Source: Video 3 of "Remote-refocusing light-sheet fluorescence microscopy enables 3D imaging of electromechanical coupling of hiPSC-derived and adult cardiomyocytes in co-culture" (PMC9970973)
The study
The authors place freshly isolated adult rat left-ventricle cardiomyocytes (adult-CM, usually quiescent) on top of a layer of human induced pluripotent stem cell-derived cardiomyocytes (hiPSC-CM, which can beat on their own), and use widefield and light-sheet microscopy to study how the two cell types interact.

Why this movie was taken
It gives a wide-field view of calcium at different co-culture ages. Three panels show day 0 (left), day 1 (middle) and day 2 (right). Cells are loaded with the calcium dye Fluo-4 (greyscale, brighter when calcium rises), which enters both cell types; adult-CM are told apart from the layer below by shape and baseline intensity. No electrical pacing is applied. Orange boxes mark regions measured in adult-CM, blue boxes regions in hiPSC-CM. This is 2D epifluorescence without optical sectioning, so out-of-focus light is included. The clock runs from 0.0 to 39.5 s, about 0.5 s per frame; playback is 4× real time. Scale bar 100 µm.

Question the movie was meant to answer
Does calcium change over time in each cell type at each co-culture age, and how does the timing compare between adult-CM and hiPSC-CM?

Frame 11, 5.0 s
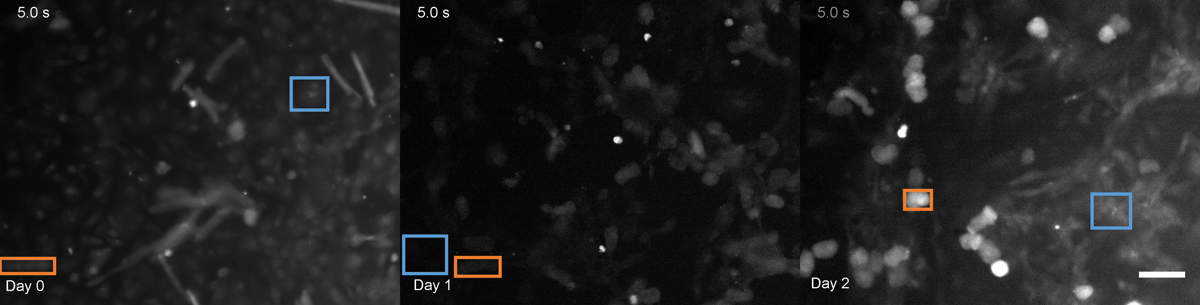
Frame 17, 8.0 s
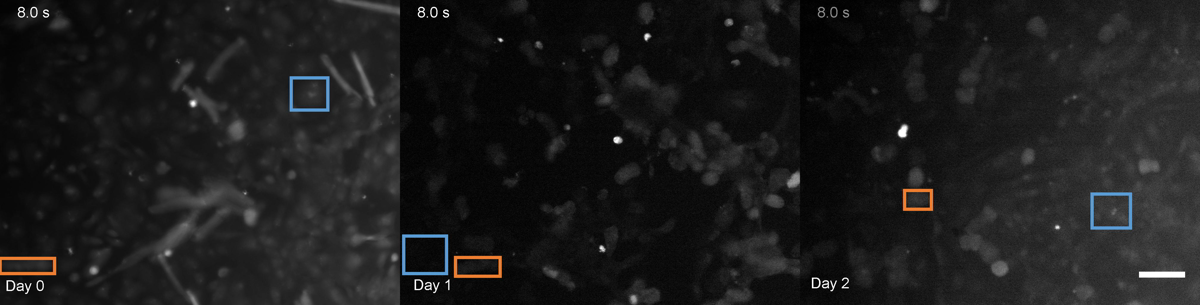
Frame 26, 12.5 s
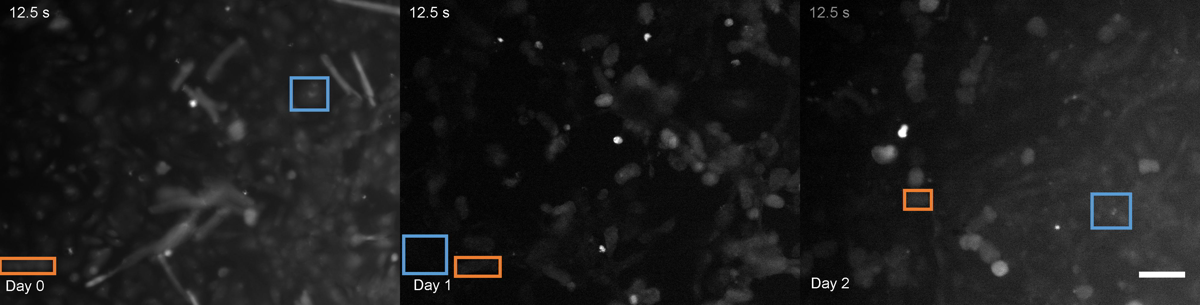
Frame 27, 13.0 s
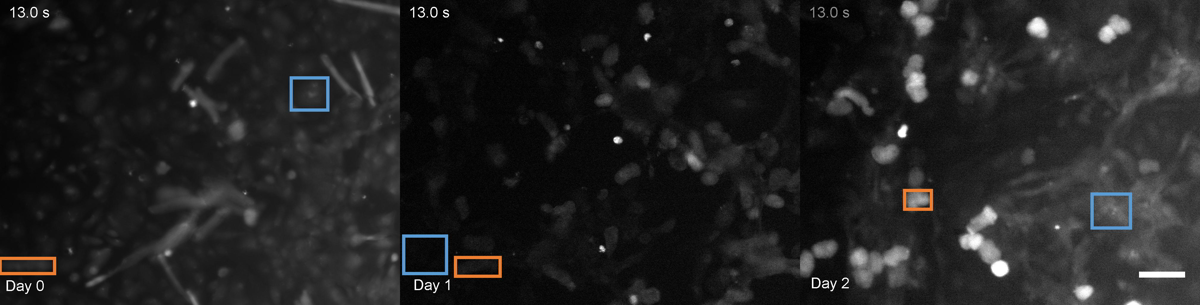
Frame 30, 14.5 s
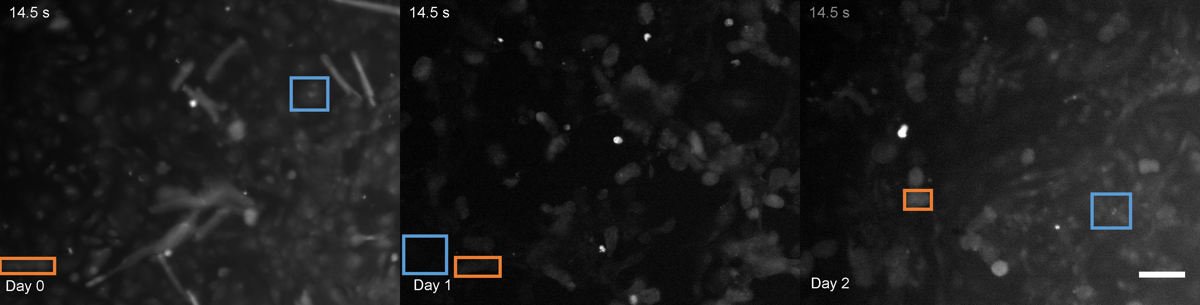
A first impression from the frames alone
Private releases may follow each shared beat in a repeating, cell-specific order. Seen, with notes for timings between sheets: after a beat the oval cell restarts in 2.5-3.5 s. The left-hand upper chain flares at 12.0, 18.0, 27.5-28.0 and 38.0 s, about 5-7 s after beats. The first upper-edge cell is active at 10.0 s and its partner at 11.0 s, again at 19.5 and 20.0 s, and at 37.0 and 38.0 s; they rise together near 29 s. The right-hand chain cell instead holds a 6-7 s rhythm regardless of beats. Known: a beat empties and synchronizes stores, and refilling sets when a spontaneous wave can start. Inference: each coupled cell may have its own refill time, giving a hidden timetable after each beat; adherence to it could report whether a cell is coupled. The left-hand chain extends the three-cell reset in the summary. Four beats are few.

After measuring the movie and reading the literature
Shared beats may restart some heart cells' clocks
Between the shared beats of a mixed culture, some heart cells release calcium on their own, and in the three fastest of six cells followed over four beats the wait after a shared beat is about the same as the wait after a private release, as if either kind restarts the cell's own clock.

The private releases are real, but the claim that each cell restarts on its own timetable after every beat is only partly supported. The reader's own test, shifting the beats, is inconclusive (p = 0.076). Paced or irregular beats, the decisive test, cannot be run on these files.

Seen: adult cells on a beating stem-cell layer flash with calcium at each shared beat, and many on day 2 also flash alone. Six cells gave a first private release after all four beats, with mean delays of 3.4 to 6.4 s and a spread under 1 s within each cell. One right-hand cell that hardly brightens in three of the four beat frames keeps a 6.7 s rhythm.

Is it a reset? The beats are nearly periodic, so a cell with a matching period would look alike. That alternative stands for the three slow cells, which include three of the reader's (p = 0.33 at 5% jitter), and it gives much of the firing order too (p = 0.14). The three fast cells separate the two: their wait after a beat is close to their wait after a private release (3.38 and 3.38 s; 4.00 and 4.00 s; 3.50 and 3.25 s), and their delays are tighter than beat-ignoring cells give (p <= 0.014). Interval regularity favours reset in 4 of 6 cells. If so, a beat simply counts as one more release, with no special timetable.

Day 1 has one beat. Afterwards 19 of 30 beat-following regions fire within 3-7.5 s (10.5 expected, p = 0.0002); spacing regions apart leaves 11 of 16 (p = 0.005). But the first wait is shorter than the next (4.75 vs 6.5 s, p = 0.026) and 9 cells silent before the beat join in, so the beat probably also loads cells with calcium. Non-followers are too few to contrast (2 of 5), although one keeps its phase clearly.

Video 2, a contraction movie, has private twitches on day 1, but only 6 of 10 sites favour reset and order is not significant. Other movies cannot test it.

Store emptying and refilling, or channel recovery, is inferred. The paper's figures and supplement do not report this; its plotted day 2 cell has no private releases. Rat trabeculae already show a pause and aligned releases after beats. What may be new is a cell-specific delay over several beats in a mixed culture, resting on few cells.

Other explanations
1. Clocks independent of the beat, with matching periods (about 20%; it cannot be excluded for the three slow day 2 cells). For: slow cells p = 0.33 at 5% jitter; order p = 0.14. Against: fast cells and pooled spread, day 1 clustering after one beat.

2. The beat loads cells and provokes extra delayed releases, instead of or besides a reset (about 50% that it contributes on day 1). For: event rate 1.4/s before, 0.36 just after, then 4.4, 3.6, 2.0, 1.1/s; 9 cells silent before the beat fire within 8 s, 2 the reverse; first wait shorter than the second. Against on day 2: fast cells wait no less after a beat than after a private release.

3. Private releases trigger the shared beat (about 3%). Against: time from last private release to the beat varies, e.g. left-hand chain 4.0, 1.5, 4.5, 4.0 s. A source out of view is not excluded.

4. Artefact of focus, motion or saturation (under 3%). Against: cell-confined rises on flat baselines. Small rises of the right-hand cell in beat frames may be stray light.

5. Neighbours trigger one another (about 5%). Pair delays vary, and the upper-edge pair ties at 29.0 s.

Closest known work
PMC6062622 (opened), Slabaugh 2018, rat trabeculae with caffeine and isoproterenol: nearest known. Same: a pause after each stimulated beat, releases at preferred latencies, and after the last beat a uniform release followed by loss of amplitude and alignment, as in the day 1 panel. Differs: 0.3-0.7 s latencies, drugs, native tissue. Left as new: in the passages read it does not follow whether each cell keeps its own delay over beats, nor a mixed human/rat culture.

PMC3656860 (opened), theory: release time is a refractory time plus a random wait, and cell-to-cell differences in refractory time desynchronize cells. Same mechanism, no co-culture data.

PMC2967435, Wasserstrom 2010 (could not be opened; known through PMC3656860): timing variability between cells in intact rat heart. It may already contain cell-specific latencies.

PMC12900431 (abstract only): phase resetting of hiPSC-CM spheroids; same idea, membrane pacemaking.

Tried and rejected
Against or inconclusive: beat-shift test p = 0.076; firing order p = 0.14 against periodic cells; slow cells p = 0.33 and 0.077 at 5 and 10% jitter; partner upper-edge cell more regular without reset; day 1 first wait shorter than second; day 1 non-followers 2 of 5 in the window; Video 2 day 1: 6 of 10 sites, order p = 0.15, four sites a, b, i, j more regular without reset. Set aside: first day 1 null, which mixed pre- and post-beat rates; Video 2 pooled-spread p < 0.001, null biased by hidden twitches; a check delay histogram, masked near beats. Videos 5, 7, 9: no usable releases; small steps in Video 5 unexplained. Day 0 not analysed cell by cell. A check failed on a missing module.

